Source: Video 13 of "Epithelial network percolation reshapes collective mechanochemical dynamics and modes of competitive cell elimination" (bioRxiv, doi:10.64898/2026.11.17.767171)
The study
The authors mix normal MDCK dog kidney epithelial cells with DNA-damaged ones in one monolayer, and study ERK signalling, cell movement and how the two populations interact. Damaged cells ("MWO") were treated with mitomycin C for 1 h and washed; control cells ("DWO") got DMSO and were washed.

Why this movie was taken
It is a drug test on a living co-culture, at a stage when control cells form separate clusters among damaged cells. TPA (10 nM), a small molecule used here to activate ERK acutely, is added at time 0. Control cells express Lifeact-mCherry, which labels F-actin (orange). Damaged cells have no actin label, so their bodies look dark; nuclei are blue (CFP). Single panel, fluorescence only. The printed clock runs from -56 to 220 min, about 4 min per frame (worked out from the clock and frame count); frames before time 0 are the untreated baseline. Scale bar 20 µm.

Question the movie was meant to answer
Does adding TPA change the shape, the F-actin or the protrusions of control cells where they meet damaged cells, and if so how and when?

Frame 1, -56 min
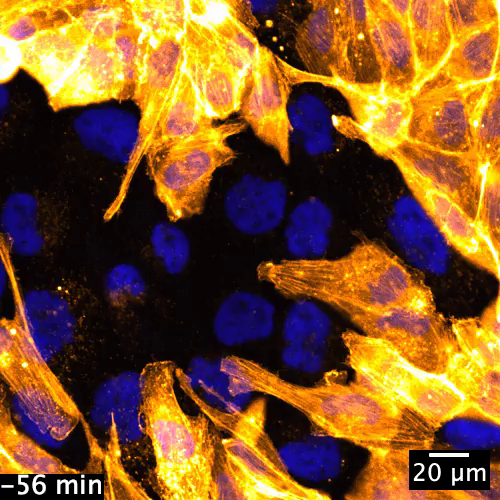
This monolayer holds two MDCK populations: control cells, whose F-actin is reported by Lifeact-mCherry, and mitomycin C-damaged cells, seen only by their nuclei. The dark ground between clusters is therefore probably mostly occupied by damaged cell bodies rather than bare substrate. Several damaged nuclei are large or lobed, as expected when crosslinked DNA blocks division while cells keep growing.

In epithelia generally, cadherin junctions coupled to cortical actin hold neighbours together, Rac and Arp2/3 drive flat lamellipodia, and myosin-loaded stress fibres pull on adhesions. ERK can shift this balance. TPA reaches ERK mainly through protein kinase C, which also acts on actin and junctions directly, so a response here would not by itself prove an ERK effect.

At this untreated baseline, control cells keep strong junctional actin inside their clusters, but their borders are mixed. Some edges are smooth and lined by a continuous actin bundle, suggesting tension along the boundary. Elsewhere, single cells send long, narrow protrusions among the damaged cells, with parallel stress fibres running to small, ruffled tips. A few tips overlap damaged nuclei, so they probably pass under or over those cells. Border cells are thus already polarised and protrusive before any drug; whether they are advancing or retracting cannot be told from one frame.

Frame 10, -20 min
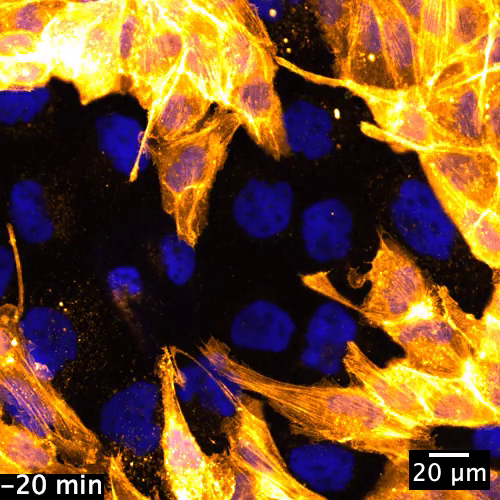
Before any drug, the border cells are already turning over their protrusions, with extension and retraction running side by side in neighbouring cells. Retraction wins: control cells cover about 52% of the field at -56 min and 47% by -20 min.

The clearest retraction is in the control cell with the broad, fibre-filled arm: the arm narrows, loses most of its parallel stress fibres and pulls back past the damaged nuclei. Its front adhesions are probably releasing under myosin tension. By -20 min the same cell puts out a spike and a small curled ruffle from its body, so it still assembles actin. Another retracting tip, on the opposite cluster, leaves an actin-rich fragment behind, consistent with an adhesion that tore rather than disassembled.

Meanwhile, the cell below the upper cluster first sends a thin spike onto a damaged nucleus, then widens behind it. Its neighbour's long process shortens.

Cells remain attached to their clusters throughout. A TPA effect must therefore exceed this unsynchronised cycling, for example as a simultaneous change across many border cells.

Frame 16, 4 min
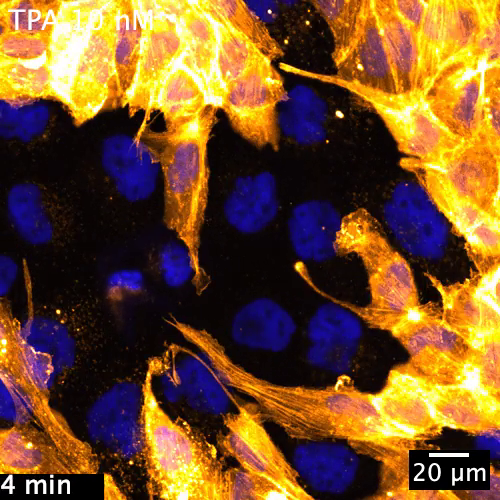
The most exploratory border cell is changing direction, and it started before TPA. This is the cell that pulled back its broad arm: its curled ruffle merges into the body edge, which widens and is already ruffling by -4 min. By 0 and 4 min a blunt lobe with a densely ruffled, actin-rich tip pushes between two damaged nuclei. The old arm thins to a thread, its tip still roughly in place, probably held by a remaining adhesion. Such a switch suggests that Rac/Arp2/3-type assembly has moved to a new front.

The cell below the upper cluster also lengthens gradually from -16 min, narrowing as its small ruffled tip passes a damaged nucleus, yet it stays attached behind. That nucleus and its smaller neighbour are compacting: by 4 min they have shrunk by about a fifth since -56 min (254 to 202 and 173 to 133 µm²) and brightened. Two damaged cells are thus probably beginning to round up, and this began before TPA.

At 4 min, stress fibres and junctional actin persist and no response is shared across borders. In other cells TPA activates PKC and ERK within minutes, so this is too early to rule out an effect; the lobe's latest growth could be boosted by TPA but cannot be credited to it.

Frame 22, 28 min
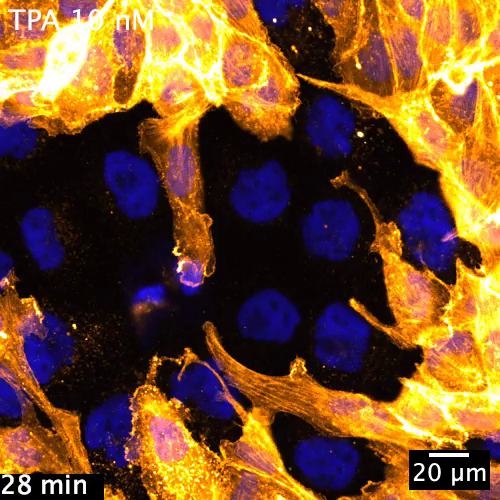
Several border control cells now ruffle at once: from about 8-20 min, spikes and fibre-filled arms begin to give way to broad, ruffled actin fronts on separate clusters. The long fibre-filled cell ruffles along its flank, building on a small ruffle already there at 4 min. The cell below the upper cluster replaces its spiky shoulder with a flat sheet and its pointed tip with a wide front overlapping a damaged nucleus. The pointed cell in the lower cluster becomes blunt. Whole clusters have not joined in: straight junctions and stress fibres persist inside them, and the left cluster's ruffled sheet was already there before TPA.

This timing fits TPA acting through PKC and Rac, with or without ERK, while contractility is retained. The direction-changing cell's lobe thins to a strand whose tip settles in place from about 20 min, as new ruffles form at its base and it spreads toward a neighbour.

The two small damaged nuclei keep compacting, to about 190 and 116 µm², as the ruffled front reaches the larger one. The upper cluster also advances as the right cluster's edge recedes. Nearby damaged nuclei shift the same way, possibly pushed, but this is not yet coordinated invasion.

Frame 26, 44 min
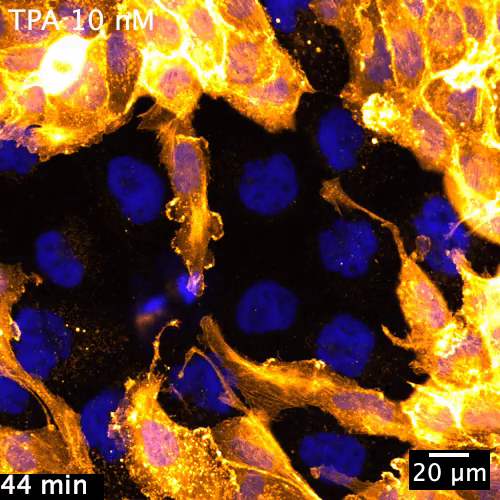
Border control cells are now ruffling strongly, but the actin appears along flanks and over cell bodies as much as at leading tips. The cell below the upper cluster gives the clearest case: its front does not widen further, and by 44 min scalloped ruffles line both sides while its link to the cluster thins. This suggests Rac-type assembly has lost a single direction, so ruffling yields little advance.

In the right cluster, one cell raises a ring of actin at 40 min that closes into a dense patch by 44 min; a second patch builds from 32 min beside a cell contact. These resemble the circular dorsal ruffles that growth factors induce elsewhere (PMC9264614); in HeLa cells expressing γPKC, TPA promotes macropinocytosis (PMC3978357).

Inside the upper cluster, a control cell rounds up with bright cortical actin and by 40-44 min holds a plate-shaped, actin-poor gap, as expected of a metaphase cell. Control cells can therefore enter mitosis under TPA.

The long cell's stress fibres become less distinct, so tension may be falling locally. The direction-changing cell narrows, opening a gap beside its neighbour, and the blunted lower cell extends a thin process again. The smaller damaged nucleus shrinks to about half its first area, in keeping with that cell rounding up or leaving the focal plane.

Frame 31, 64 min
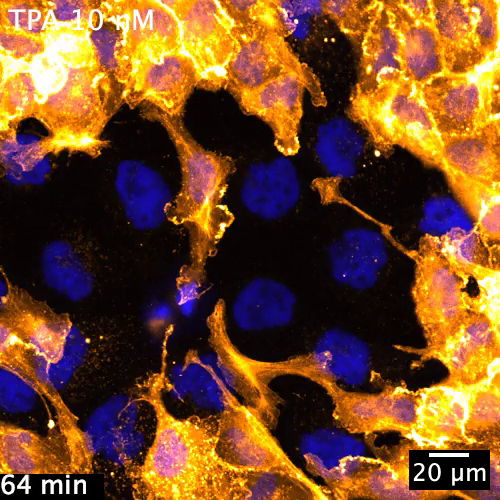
The border control cells now turn ruffling into spreading at several places, while contraction between fixed adhesions reshapes others. The left cluster pushes a broad, ruffled sheet over a damaged nucleus, and by 60-64 min the upper cluster extends a blunt, actin-rimmed lobe and a separate finger. Inside that cluster the rounded control cell cleaves into two bright bodies at about 52 min, completing a division.

The direction-changing cell ruffles along the flank facing its neighbour from 48 min, widens and rejoins it by 64 min, leaving a small hole; the gap noted earlier was therefore temporary. Its strand thins further, but the tip stays anchored.

In the right cluster, the patch beside the cell contact fades by 52 min, whereas the ring-derived patch breaks up at 48 min and re-forms at 52-60 min. On the cell below the upper cluster, flank ruffles shrink by 52 min and then re-form, so this assembly is cyclic.

The long cell's edges draw into deep concave arcs between a held tip and its body, with actin bundled along them. This weakens my suggestion of falling tension: myosin probably still pulls while the sheet between adhesions retracts. In a pancreatic epithelium, PKC activators raise myosin contractility through ROCK-II, insensitive to ERK inhibition (PMC2685374). TPA thus appears to add protrusive activity without abolishing contractility, with ERK's share unresolved.

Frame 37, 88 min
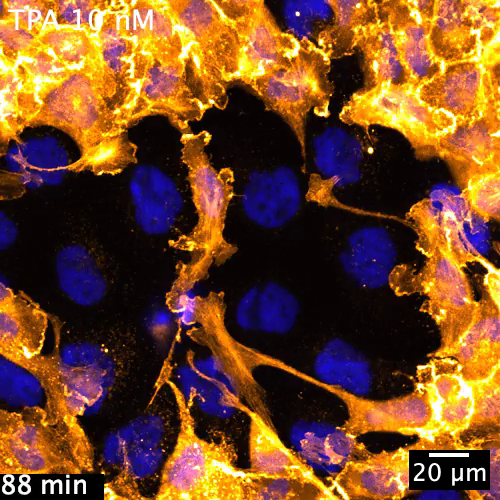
Ruffling now spreads from the borders into the clusters. Between about 64 and 88 min, control cells inside the upper and right clusters replace straight junction lines and parallel fibres with scalloped, folded actin, including cells that do not touch damaged territory within the field. The two daughters of the dividing cell flatten and ruffle as well, by 76 min. A response this general points to TPA acting on control cells directly rather than only at contacts with damaged cells.

At the border, cells become less tied to their clusters. The cell below the upper cluster ruffles along its flanks, then from about 76 min raises a ruffled lobe at its rear. By 88 min its tail link is barely visible. Rac-type assembly at the rear, with myosin pulling on a weakened junction, could explain this.

Meanwhile the long cell widens its narrow arm into a fibre-filled fan, and the two fronts meet, or overlap, at a compacted damaged nucleus. Whether they form a cadherin junction is unclear.

Protrusion remains uneven: the upper cluster's blunt lobe collapses to a thin retraction strand by 80-88 min while its shoulder ruffles. The left cluster's edge fans out beside a taut actin arc, and the right cluster adds lobes after 76 min. Adhesion and contractility therefore persist alongside ruffling; ERK's part remains unresolved.

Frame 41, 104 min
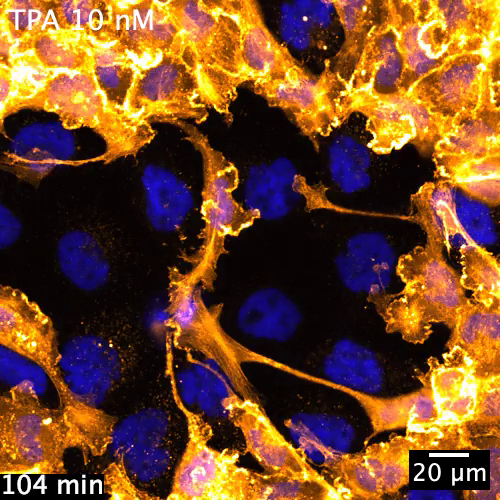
Border control cells are now converting ruffling into bridges and closure between clusters. The cell below the upper cluster reconnects behind: its rear lobe reaches the cluster edge by 96-100 min, so the loosened link I described was temporary. Whether cadherin contact has re-formed is not visible. From 96 min the same cell also pushes a ruffled sheet sideways, up to the edge of a damaged nucleus, while its ends stay attached and its body bows.

The upper cluster closes the gap to its right-hand neighbour by about 100 min as its leftover strand shortens and ruffled fronts take over. The right cluster spreads broad, scalloped lobes, leaving fine actin threads on a damaged nucleus. The lower cell's thin process now appears continuous with the strand from the two meeting fronts.

The gain is not uniform: the left cluster withdraws its sheet from a damaged nucleus. Sustained Rac-type assembly, probably PKC-driven, seems to favour contact-making over directed invasion, with adhesion still holding and ERK's share unresolved.

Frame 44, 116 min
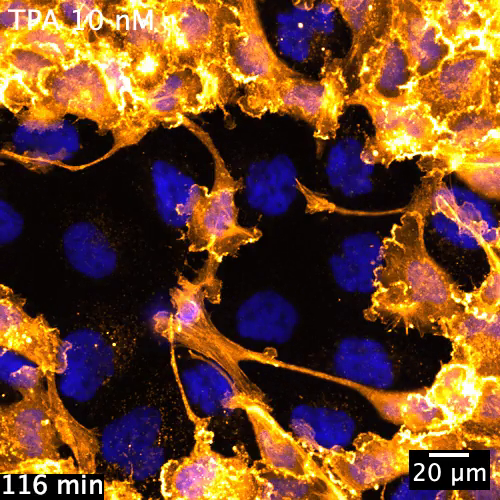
Border control cells are now turning scattered ruffles into broader sheets, still without a fixed direction. The bridging cell below the upper cluster shows this best: its ruffles toward the right cluster shrink after 108 min, a new lobe opens on the opposite flank by 112 min, and by 116 min it overlaps a damaged nucleus. Rac-type assembly has probably switched sides, while actin bundles still run into the cell's narrowing arms. Its thinning front neck suggests the bridge is under strain.

In the right cluster, separate scalloped lobes merge into one fan that reaches a damaged nucleus, while its rear edge becomes concave around an opening. Advance in front is thus coupled to pulling or retraction behind.

The upper cluster fills a notch in its border and spreads over another damaged nucleus; the left cluster extends one sheet as a lower one withdraws. Nearly two hours after TPA, protrusion remains vigorous but locally reversible, consistent with sustained PKC signalling; ERK's share is still untested.

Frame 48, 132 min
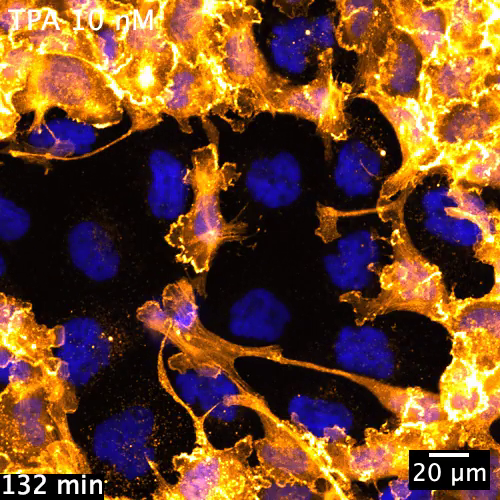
Border control cells are now giving up some of the bridges and sheets they built, as retraction catches up with ruffling. The bridging cell shows this best: its side lobe collapses into retraction fibres by 124-132 min, while a ruffled lobe climbs back along its tail and another spreads on the opposite side of its front. Both connecting necks dim and thin, so the strain I inferred has probably weakened these links, though faint traces remain.

In the right cluster, the broad fan withdraws from a damaged nucleus from 120 min, leaving threads and a narrower arm. The upper cluster's right edge also retreats into a smooth arc, then reaches down to its neighbour.

The direction-changing cell's long-anchored tip finally shifts: its point retracts as a small lamella opens sideways by 124 min, showing that actin still assembles far from the cell body. Adhesion turnover under myosin tension, alongside Rac-type assembly, would explain this mix; sustained PKC signalling remains plausible, with ERK's role unresolved.

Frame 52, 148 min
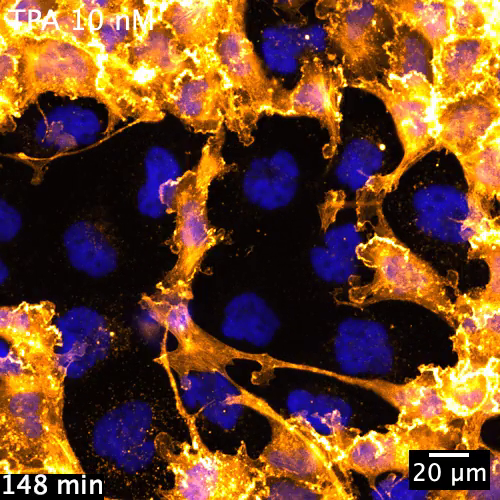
Border control cells are now rebuilding some connections while loosening others. The bridging cell reverses the weakening I described at 132 min: its front advances onto the long cell's tip by about 140 min, and its tail regains an actin-rich link to the upper cluster by 144-148 min. Its side retraction fibres disappear, so actin assembly and adhesion probably now favour the two ends. Whether cadherin contact forms is not visible.

The long cell draws in its two blunt tip lobes but curls a new one from its concave arm. The lower cell's bowed process straightens, suggesting the chain is under tension.

In the direction-changing cell, the actin rod to the distant tip fades while that tip still ruffles and a sheet grows at the rod's base; actin can evidently assemble there as its cable disassembles. The cell below it thins its upward arm and raises a broad, ruffled crescent. The upper cluster meanwhile retracts from a damaged nucleus. Protrusion remains vigorous but locally reversible, with no common invasion direction.

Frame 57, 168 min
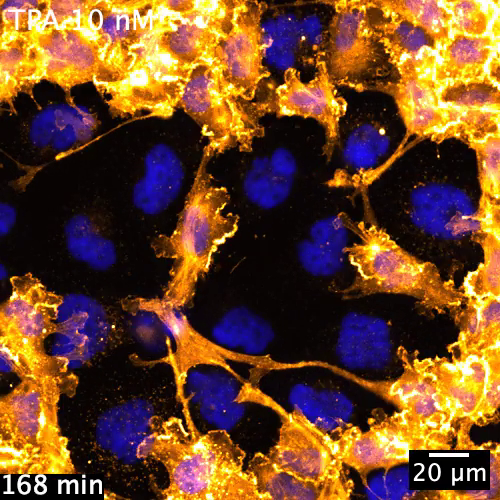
Border control cells are now losing several thin extensions as contraction outpaces adhesion, while nearby edges still ruffle. In the direction-changing cell, the distant tip is drawn toward the arm and its base sheet collapses by 160-168 min into a compact, ruffled end with a thin strand toward the cell below. Anchorage there has probably weakened under myosin pull.

The cell below pushes its crescent onto a damaged nucleus by 156 min, then withdraws it, leaving a spike and a dense actin focus with radiating fibres. The upper-left cluster recedes into scallops strung on retraction fibres, and its long strand parts by 164-168 min.

The bridging cell withdraws its lobe from a damaged nucleus and opens a broad ruffle on the opposite flank, but its tail narrows again, so the regained link is fragile. Where it meets the long cell, a damaged cell with a shrunken nucleus now shows as a rounded, out-of-focus body with the long cell's arms curving along its edge. This looks like a damaged cell rounding up between control protrusions, though detachment is not seen.

The lower-left cluster spreads over a damaged nucleus. Rac-type protrusion therefore persists nearly three hours after TPA, without stable anchorage or shared direction.

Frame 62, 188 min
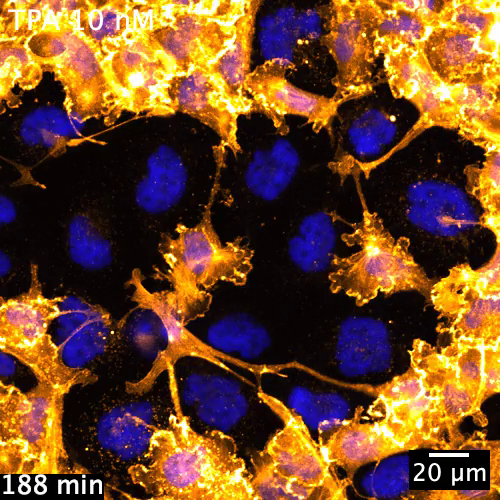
Border control cells are now becoming more compact and radially ruffled, as protrusion spreads around the perimeter while their long links are drawn thin. The bridging cell shows this best: its flank ruffle fans out at 172 min, then breaks into scalloped lobes as the body shortens and its nucleus moves away from the upper cluster. As the fan withdraws, its hooked edge stays behind from 176 min as an actin-rich fragment, probably torn at an adhesion, while the tail stretches into a beaded thread.

The cell with the dense actin focus keeps that focus for at least 20 min while ruffles surround it and fibres radiate outward. It therefore looks like a stable contractile hub, unlike the earlier transient patches.

The rounded damaged cell, about 20 µm across, now lies in a cup formed by the long cell's arms. Its nucleus is reduced to a small, blurred core, as expected if the cell has risen out of the focal plane; it has not left the field.

Loss is still local: the lower-left sheet collapses into arcs over a damaged nucleus, whereas a small upper cell turns sideways and joins or overlaps both neighbouring clusters by 188 min. Sustained PKC-Rac signalling with intact myosin pull could explain this; ERK's share remains untested.

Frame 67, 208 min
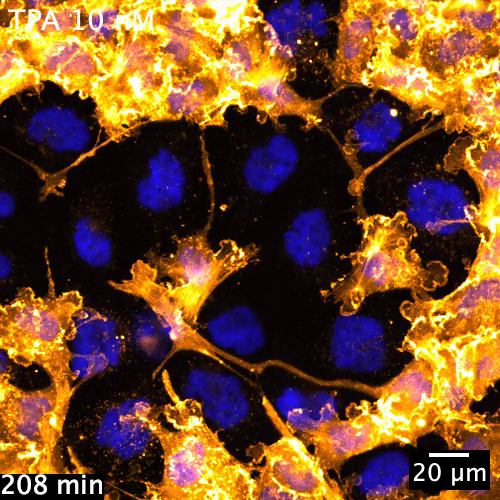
Border control cells are now swapping radial ruffling for fibre-filled, polarised shapes in places, while their long links are remodelled under tension. The bridging cell narrows its scalloped perimeter into ruffle-tipped arms with parallel stress fibres and settles against or over the long cell; its tail persists as a smoother thread. The cell below the direction-changing cell keeps its dense actin focus in the same place, beside the nucleus, and from about 200 min adds elongated bundles that run from it past the nucleus. The hub thus outlasts the ruffles around it, as expected of a contractile anchor. That cell extends lobes as its link to the right cluster thins almost out of sight, while the node above is drawn toward it.

The lower cell's upright process comes free of the long cell by 204-208 min, as that cell's lower arm shrinks. Conversely, the upper-left strands meet or overlap by 200 min. In the right cluster, an actin ring sweeps over one cell around 196-200 min and disperses, probably another circular dorsal ruffle. Rac-type assembly and myosin pull thus still coexist after more than three hours of TPA, consistent with sustained PKC signalling; ERK's share remains untested.

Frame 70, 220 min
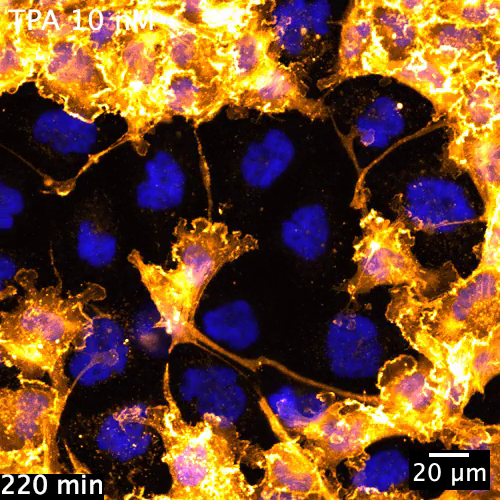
Border control cells keep ruffling to the end, and the polarised shapes I described at 208 min prove short-lived. The bridging cell pushes a rounded lobe from beside its nucleus by 216 min, which widens by 220 min into a scalloped crown climbing its tail. Below it, the fibre-filled fan draws into a tapered arm, so contraction and Rac-type assembly again work side by side.

The cell with the dense focus still has it, compact again by 220 min, and withdraws its lower lobes, leaving a thin strand toward a damaged nucleus, while its side lobe joins or overlaps the right cluster. The lower cell's process again nearly reaches the long cell, so that separation was brief too. The upper-left cluster advances an actin-rimmed sheet onto a damaged nucleus.

Overall, ruffles appeared on a few border cells 8-20 min after TPA and spread through the clusters by about 60-90 min, lasting and reversible. Contractility was retained, and control cells cover about 48% of the field at both 0 and 220 min, so there was no common invasion. PKC signalling probably drives this; without a vehicle control or ERK readout here, causality and ERK's share stay open.

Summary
The control MDCK cells' actin balances Rac/Arp2/3-type protrusion against myosin pull at adhesions and junctions. Before TPA (-56 to 0 min), border cells kept fibre-filled arms, smooth edges and slowly cycling spikes, and on balance retracted. At 8-20 min after TPA, ruffled fronts appeared on a few border cells in separate clusters. By 44 min, ruffles lined flanks and cell bodies, and between about 60 and 90 min they spread through cluster interiors. From about 64 to 116 min, ruffled sheets and bridges formed between clusters; many then withdrew, leaving strands and actin fragments. By 168-220 min, border cells were more compact and scalloped, often on thin tethers. One control cell inside the upper cluster rounded up and divided (about 30-76 min), so TPA did not block mitosis there.

Stress fibres and straight junctional actin held early, but from about 76-104 min folded, ruffled actin largely obscures or replaces them inside clusters. Taut arcs and retraction still suggest contractility. Control cells covered about 48% of the field at 0 min, 50% at most (88 min) and 48% at 220 min, so they did not take over the damaged territory. PKC-driven Rac activity is a likely but unmeasured mechanism.

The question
The movie answers partly. Yes, the control cells changed after TPA: fibre-filled arms and smooth edges gave way to reversible ruffles, first locally at 8-20 min, conspicuous by 44 min, general by about 90 min and still present at 220 min. F-actin shifted toward scalloped edges and dorsal folds, and cells rounded up or stretched into thin links. The control-cell outline, relative to covered area, lengthened by nearly half between 0 and 190 min. Protrusion rose without lasting, directed advance over damaged cells.

The spread across clusters favours a drug effect. In the companion movie, a similar co-culture given EGF (100 ng/mL) and imaged for as long did not develop this ruffling; its outline became simpler. Imaging time alone is therefore an unlikely cause, and since EGF also activates ERK in general, ERK alone may not suffice. However, neither movie is a vehicle control, some protrusions were active before TPA, and no ERK readout or inhibitor separates ERK from PKC's other targets. In a pancreatic epithelium, PKC activators break junctions through ROCK-II and myosin, insensitive to ERK inhibition (PMC2685374).

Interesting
1. Control cells deep inside clusters ruffle as well as border cells, only later (about 60-90 min against 8-20 min). TPA may therefore act without contact with damaged cells. I am confident of the pattern. Test: TPA on pure control monolayers, with MEK, PKC or Rac inhibitors.

2. Two damaged nuclei compact where control protrusions converge. One shrinks from about 173 to 64 µm² by 64 min, the other from 254 to 138 µm², while larger neighbours stay near 400-600 µm². The first later sits in a rounded, out-of-focus body about 20 µm across, cupped by the long cell's arms. These damaged cells are probably rounding up toward extrusion. Shrinkage began before TPA, so the drug did not start it, and neither cell is seen to leave. I am confident of the compaction, less of the fate. Test: z-stacks with a membrane label and caspase reporter.

3. Control cells keep thin tethers across damaged territory, and some leave actin fragments there. The tip of one strand, formed just after TPA, stayed anchored from about 20 to 124 min. These links may mark strong adhesions to matrix or to damaged cells. I am confident they persist, but not of what holds them. Test: paxillin and E-cadherin imaging in z, plus laser cutting to measure recoil.

